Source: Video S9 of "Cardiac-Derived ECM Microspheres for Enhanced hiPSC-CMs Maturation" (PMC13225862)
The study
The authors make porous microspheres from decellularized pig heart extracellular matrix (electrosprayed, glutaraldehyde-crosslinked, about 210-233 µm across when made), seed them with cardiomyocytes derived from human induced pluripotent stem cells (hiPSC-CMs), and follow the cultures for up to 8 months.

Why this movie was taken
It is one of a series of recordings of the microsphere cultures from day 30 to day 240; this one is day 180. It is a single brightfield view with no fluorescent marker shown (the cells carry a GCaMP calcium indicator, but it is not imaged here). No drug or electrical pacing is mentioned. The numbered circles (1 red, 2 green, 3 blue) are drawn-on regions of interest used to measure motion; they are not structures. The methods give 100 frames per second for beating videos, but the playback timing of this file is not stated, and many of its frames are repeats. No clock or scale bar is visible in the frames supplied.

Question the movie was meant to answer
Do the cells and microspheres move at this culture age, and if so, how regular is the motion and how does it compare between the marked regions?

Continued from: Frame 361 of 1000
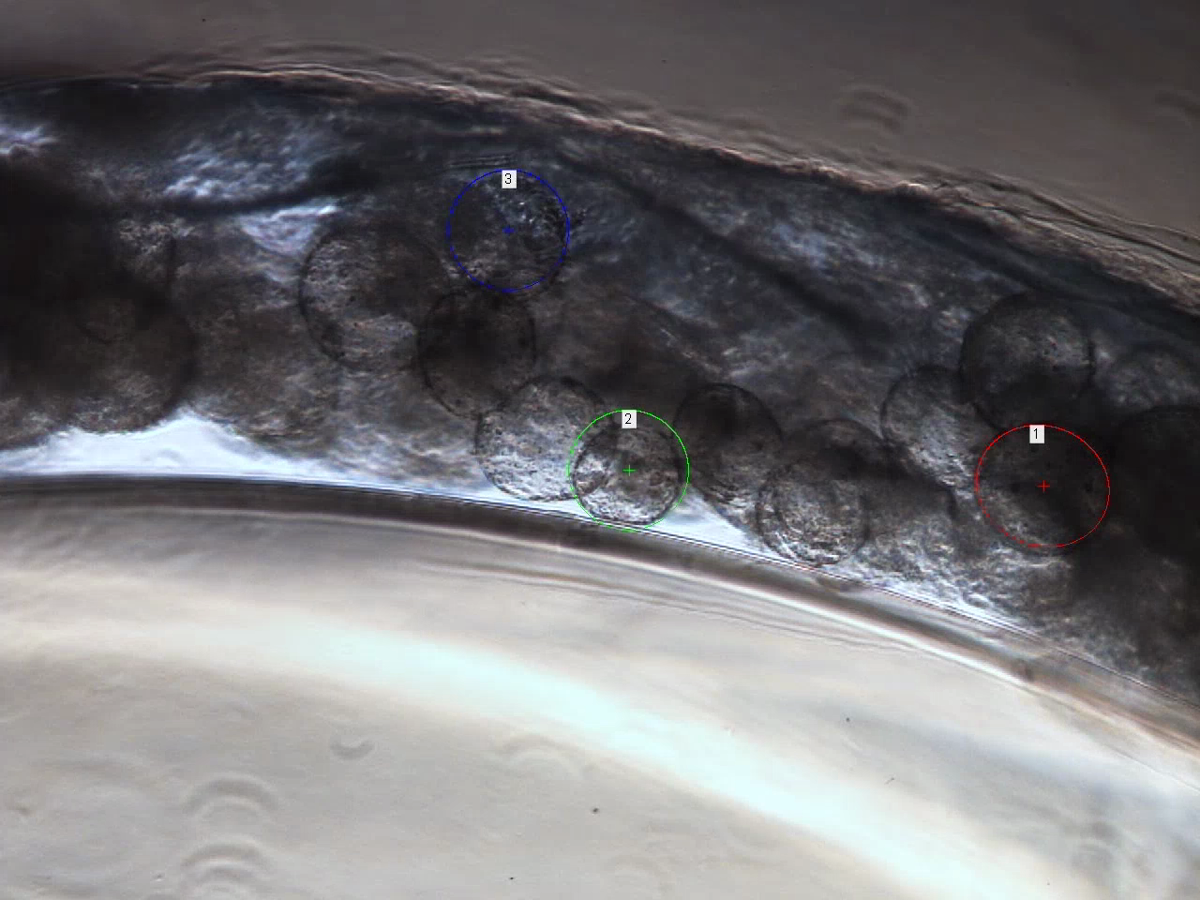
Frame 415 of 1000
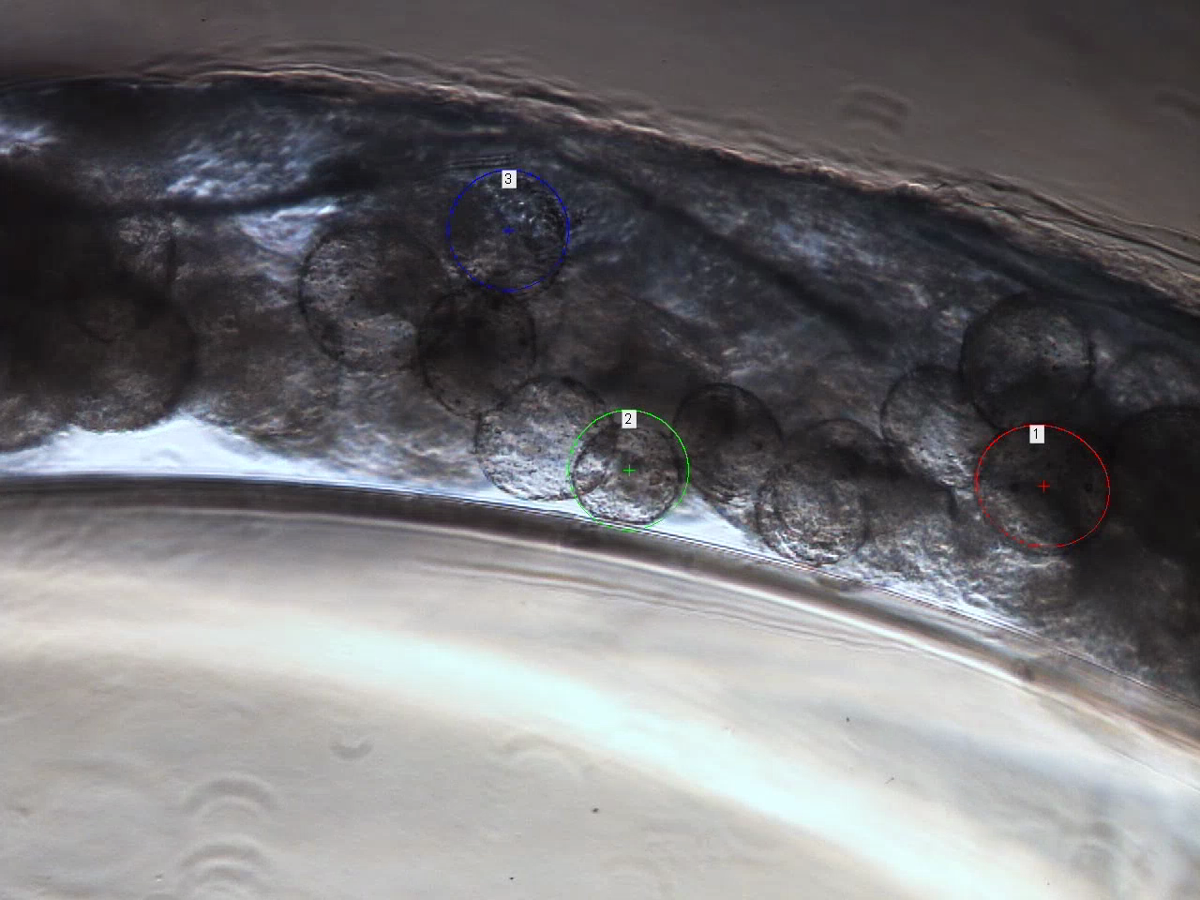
The tissue rests for most of the interval and the cardiomyocytes are most likely still in the same long diastole. The spheres around regions 1, 2 and 3 hold their positions to within a tiny fraction of a sphere's width, so the matrix has released nearly all its stored strain. Close to the end, the large dark sphere lifts slightly farther from the vessel edge, by under one percent of its width, and its granular neighbour shifts with it.

That small lift has the same pattern as the one just before the first pull, confined to the far end. It may be the earliest shortening of muscle deeper in the tissue or beyond the view, before the visible far end is pulled toward the edge, so a second contraction may be close. It could also be chance, since it has been seen only once before.

No pull and recoil has occurred. If beating is regular, its period exceeds about 265 file frames from the first onset. Slow pacemaker depolarisation could explain such a pause, as could irregular or occasional firing; a single beat cannot separate them.

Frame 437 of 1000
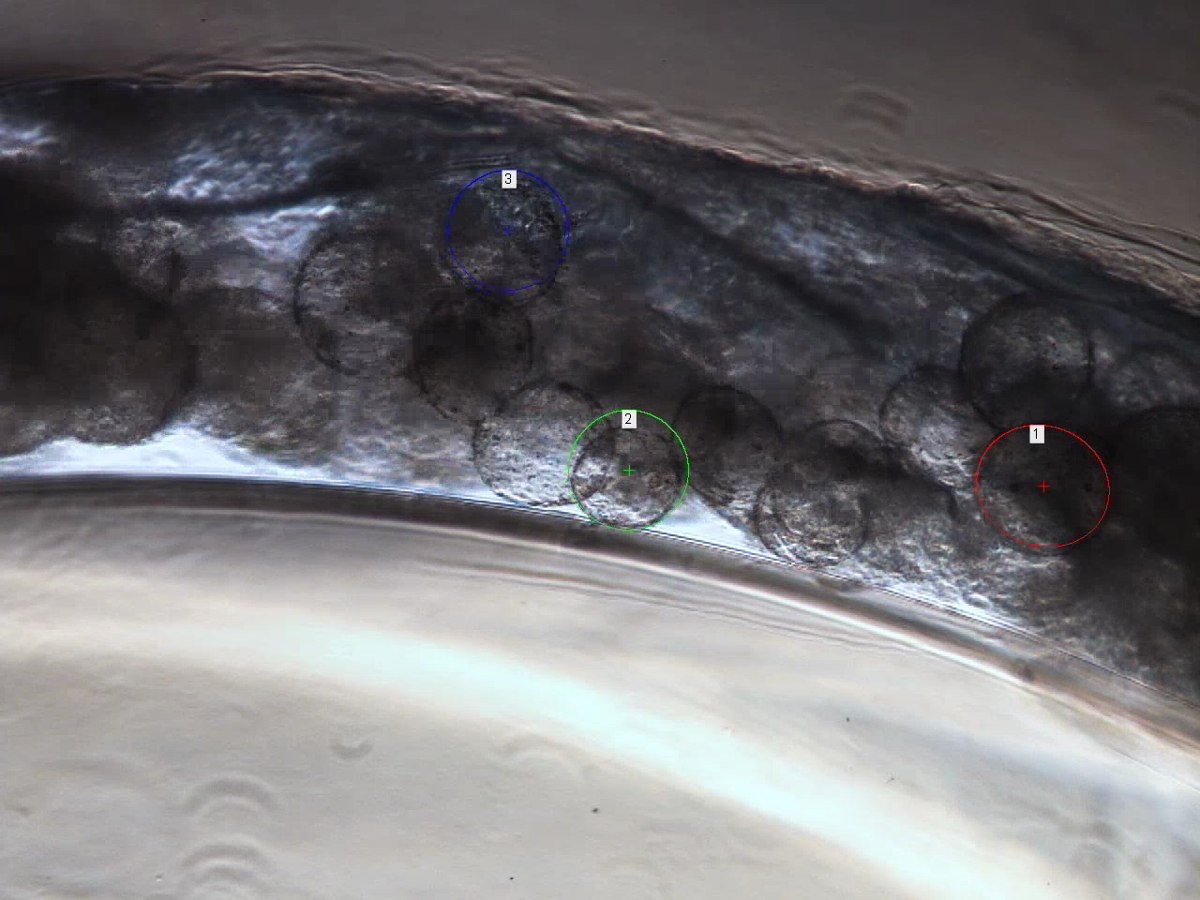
The cardiomyocytes are now most likely shortening in a second beat, ending the long diastole. The tissue rests for about the first half of the interval. The large dark sphere is then drawn toward the vessel edge, narrowing its gap, while its granular neighbour shifts toward region 1. By the end the dark sphere and its neighbour are pulled farther toward the edge and the sphere beside region 3 has moved away from region 1. Region 3 moves with that sphere, region 2 and its neighbour move slightly, and region 1 hardly at all. The vessel edge stays fixed.

This repeats the first pull's direction, gradient and order, with the far end moving first, so a one-off slump is now unlikely. Probably calcium has again risen and cross-bridges are pulling along the same connections. The muscle that shortens first may lie toward the far end, although stiffer or thicker tissue could also restrain region 1.

The small lift just before each pull suggests a repeatable start at that end. The two onsets are about 275 file frames apart, but the picture changes only every 12 file frames or so and the playback rate is unknown, so the time in seconds is uncertain. One interval cannot establish regularity, and the recoil hasn't yet appeared.

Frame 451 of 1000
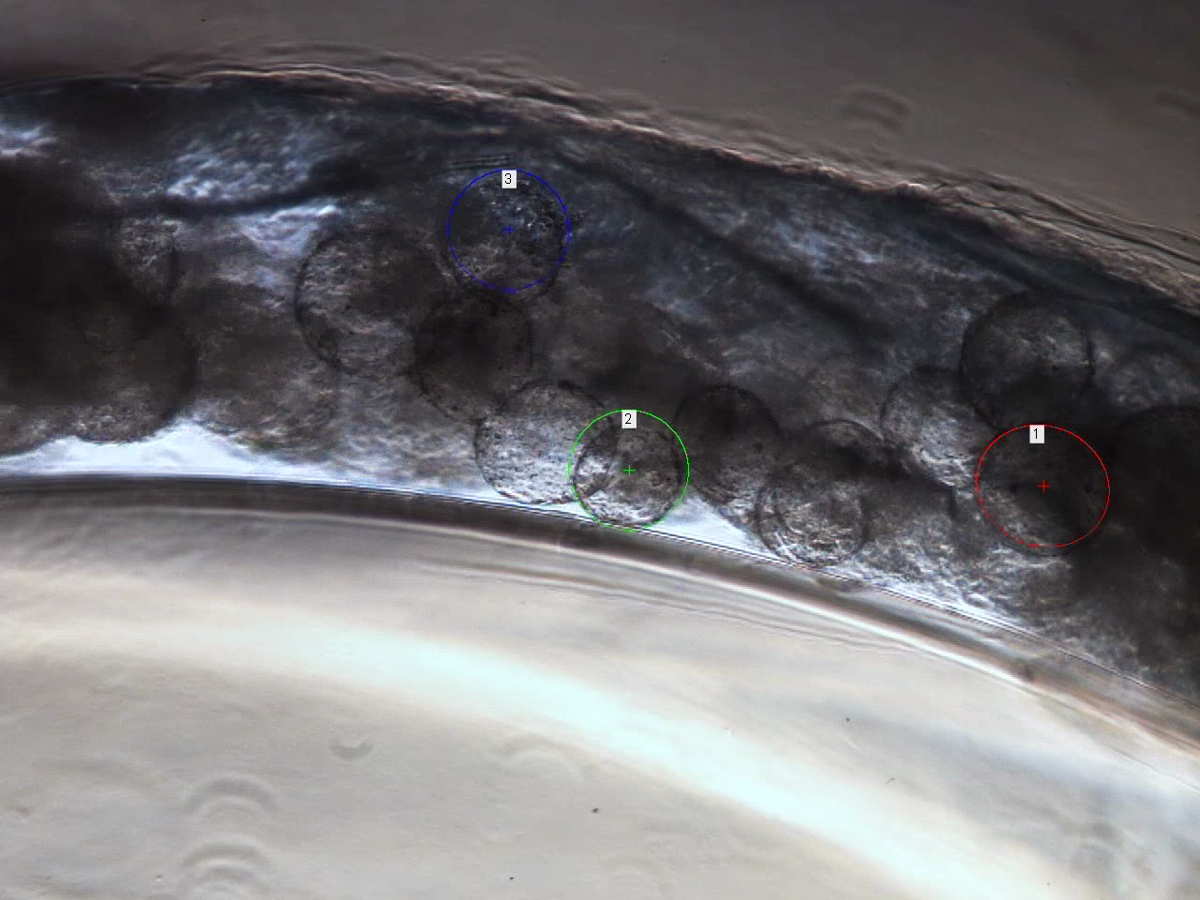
The far-end cardiomyocytes seem to hold this second contraction while the rest of the band starts to move the other way. The large dark sphere keeps nearly all its displacement and its gap stays narrowed. By the end of the interval, the sphere beside region 3 and region 3 itself have moved back toward region 1 by one to two percent of a sphere's width, and region 2 has passed its resting position in that direction. Region 1 shows no clear movement. The earlier part of the hold is the same image repeated, so its length is only approximate.

At the far end, calcium is probably still high enough to keep cross-bridges cycling against stretched matrix and crosslinked spheres. The middle reverses before that end has let go, as it did in the first beat, so release at the far end cannot be the whole explanation. Muscle nearer region 1, or beyond it, may be starting to shorten and draw the band its way, or the middle's own fibres may be relaxing first. Full relaxation isn't yet established, and the two beats' durations can't yet be compared.

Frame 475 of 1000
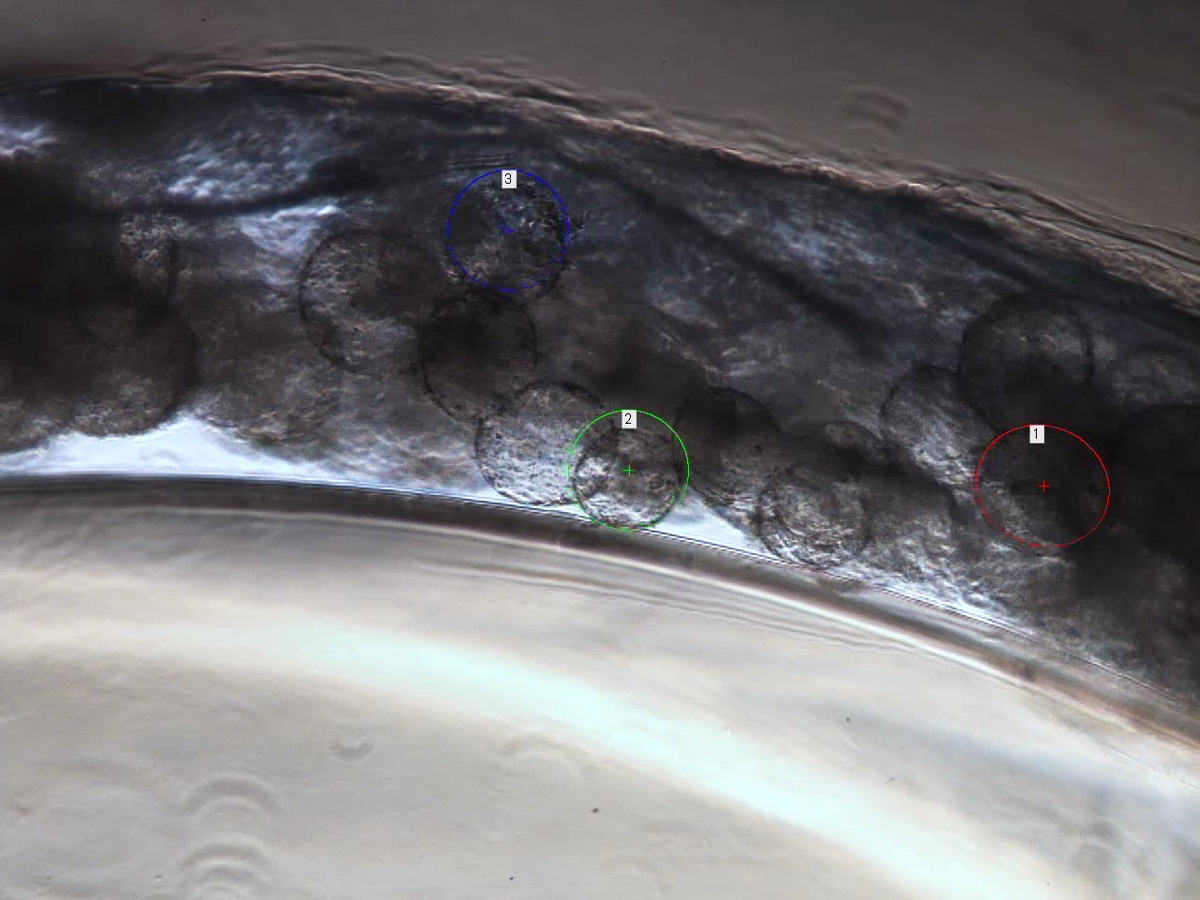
The far-end cardiomyocytes most likely relax from the second beat here, while the band makes the same large excursion toward region 1 as before. The tissue stays near its earlier position at first. Then, about mid-interval, the large dark sphere lifts from the vessel edge and all the spheres from region 3 to region 1 jump toward the near end. Regions 1, 2 and 3 are now displaced about equally, by some 6-7% of a sphere's width, although regions 1 and 2 hardly moved in the pull. By the end, almost all of the shift along the band has been undone, leaving the middle and far spheres still a little toward the vessel edge.

Probably calcium is being cleared and cross-bridges detach at the far end. The excursion is several times larger than the preceding displacement of regions 1 and 2, so elastic overshoot is a poor explanation; later shortening of muscle at or beyond the region 1 end, followed by its own release, fits better. Its quick return suggests a contraction that lets go, not slow creep.

In both beats the jump comes about 36-38 file frames after the first sign of the pull. That suggests similar timing, but rhythm still rests on one interval.

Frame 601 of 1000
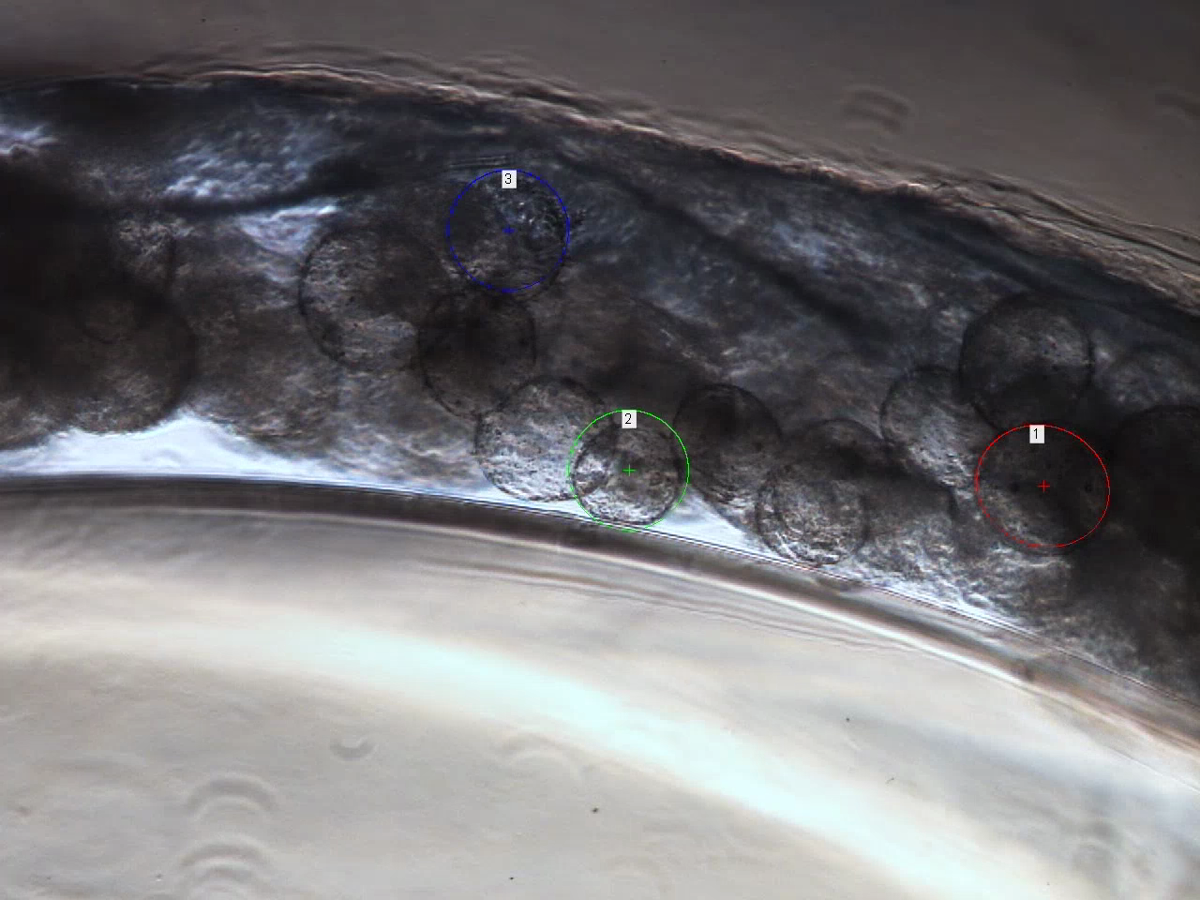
The tissue finishes settling from the second beat, and the cardiomyocytes most likely return to diastole. The slow return runs through the whole band, not just near region 1: the large dark sphere, the sphere beside region 3, region 3 and region 2 ease away from the vessel edge by about 2-3% of a sphere's width. They move fastest early and more slowly later, and end almost at their resting positions. Region 1's specks, already close to rest, change little. No third pull appears.

The same fading return followed the first beat, with about the same pace: half of the remaining displacement goes roughly every 25-30 file frames. Its smoothness fits viscoelastic matrix and crosslinked spheres giving up stored strain, perhaps with residual muscle tension declining. It is separate from the abrupt excursion toward region 1 and its quick reversal, which more probably come from muscle shortening and letting go. Calcium is probably low again and the sarcoplasmic reticulum refilled.

The quiet so far, about 175 file frames from the second onset, is compatible with the earlier interval of about 275, but doesn't yet test regularity.

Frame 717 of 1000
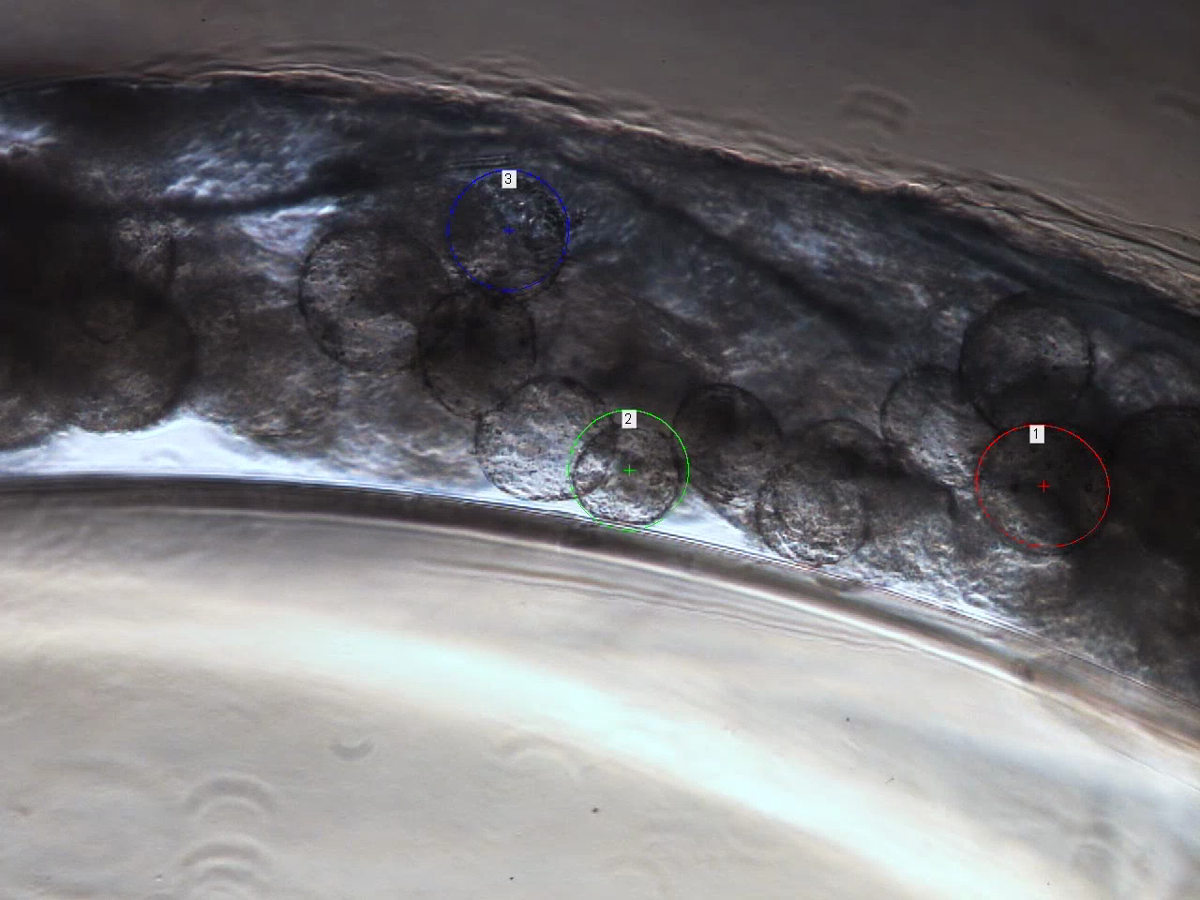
The tissue stays at rest, so the cardiomyocytes are most likely still in the diastole that followed the second beat. The large dark sphere at the far end, the strongest mover in both pulls, remains off the vessel edge with its gap open. The spheres around regions 1, 2 and 3 lose only the last trace of their displacement and then hold, with no pull or recoil. Near the end, the far sphere shifts away from the vessel edge by a barely detectable amount. The pattern resembles the small lift before each earlier pull but is weaker, so it is only a hint that the far end is about to contract.

Calcium is probably low and cross-bridges mostly detached while pacemaking cells drift toward threshold. The wait since the second onset is about 290 file frames, already slightly longer than the first interval of about 275. That small excess still fits a slow, fairly steady pacemaker. Occasional firing remains possible, and only the time of the next pull can separate the two.

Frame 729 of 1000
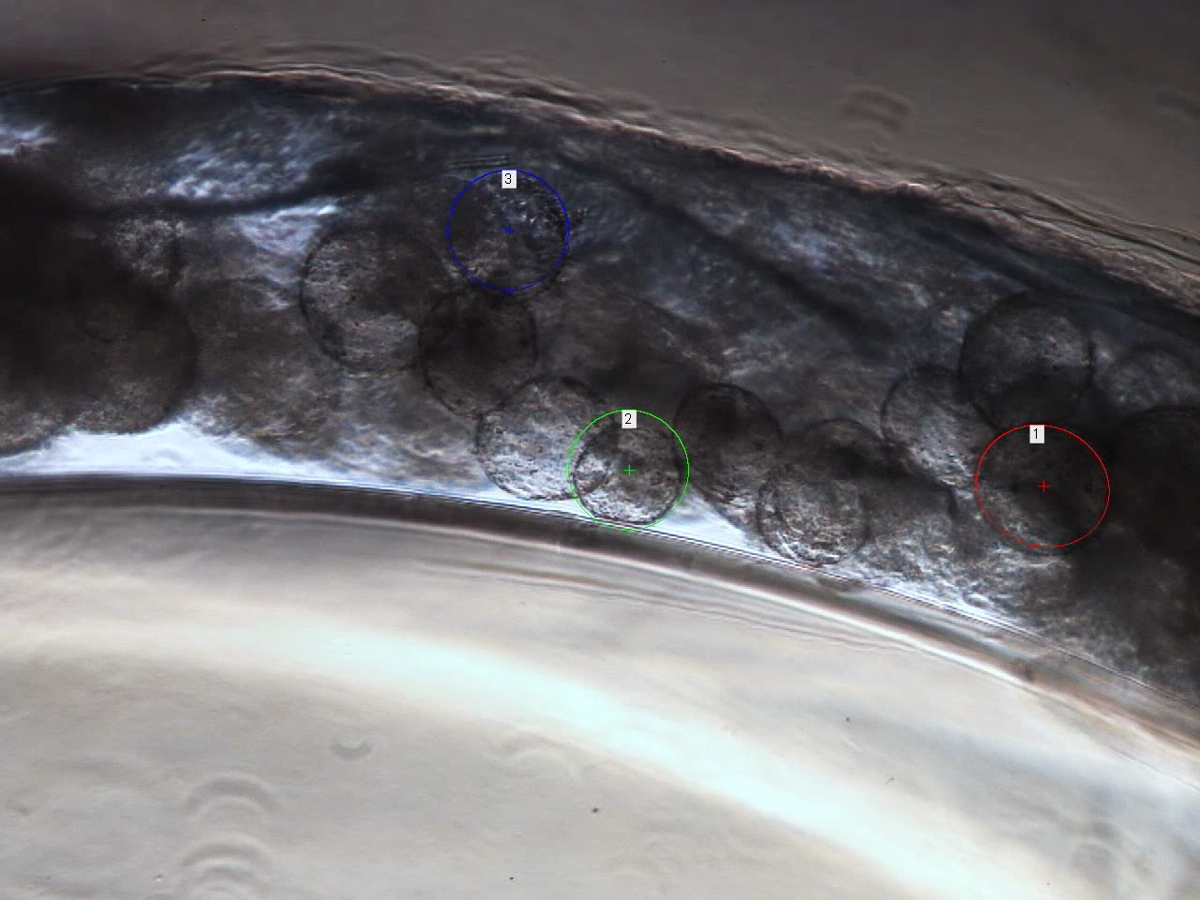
The cardiomyocytes most likely begin a third contraction here, close to when a steady pacemaker would predict. At the far end, the granular tissue beside the large dark sphere shifts toward region 1 and the dark sphere is drawn slightly toward the vessel edge, narrowing the gap. That sideways shift of the granular neighbour also opened the second pull. The sphere beside region 3 and region 3 barely move, the spheres at regions 2 and 1 show little or no displacement, and the vessel edge stays fixed. The shift comes as one early step and the image then repeats.

Calcium has probably risen again, with cross-bridges pulling first at the far end, as before. The dark sphere's displacement is only one to two percent of its width, so the beat remains provisional until a fuller pull and a recoil follow. If it is confirmed, the second interval is about 295 file frames against about 275 for the first. That favours slow, fairly regular firing over occasional beats, though two intervals are still few. Region 1's stillness doesn't show that its cells are unexcited; they may be held still or may act later.

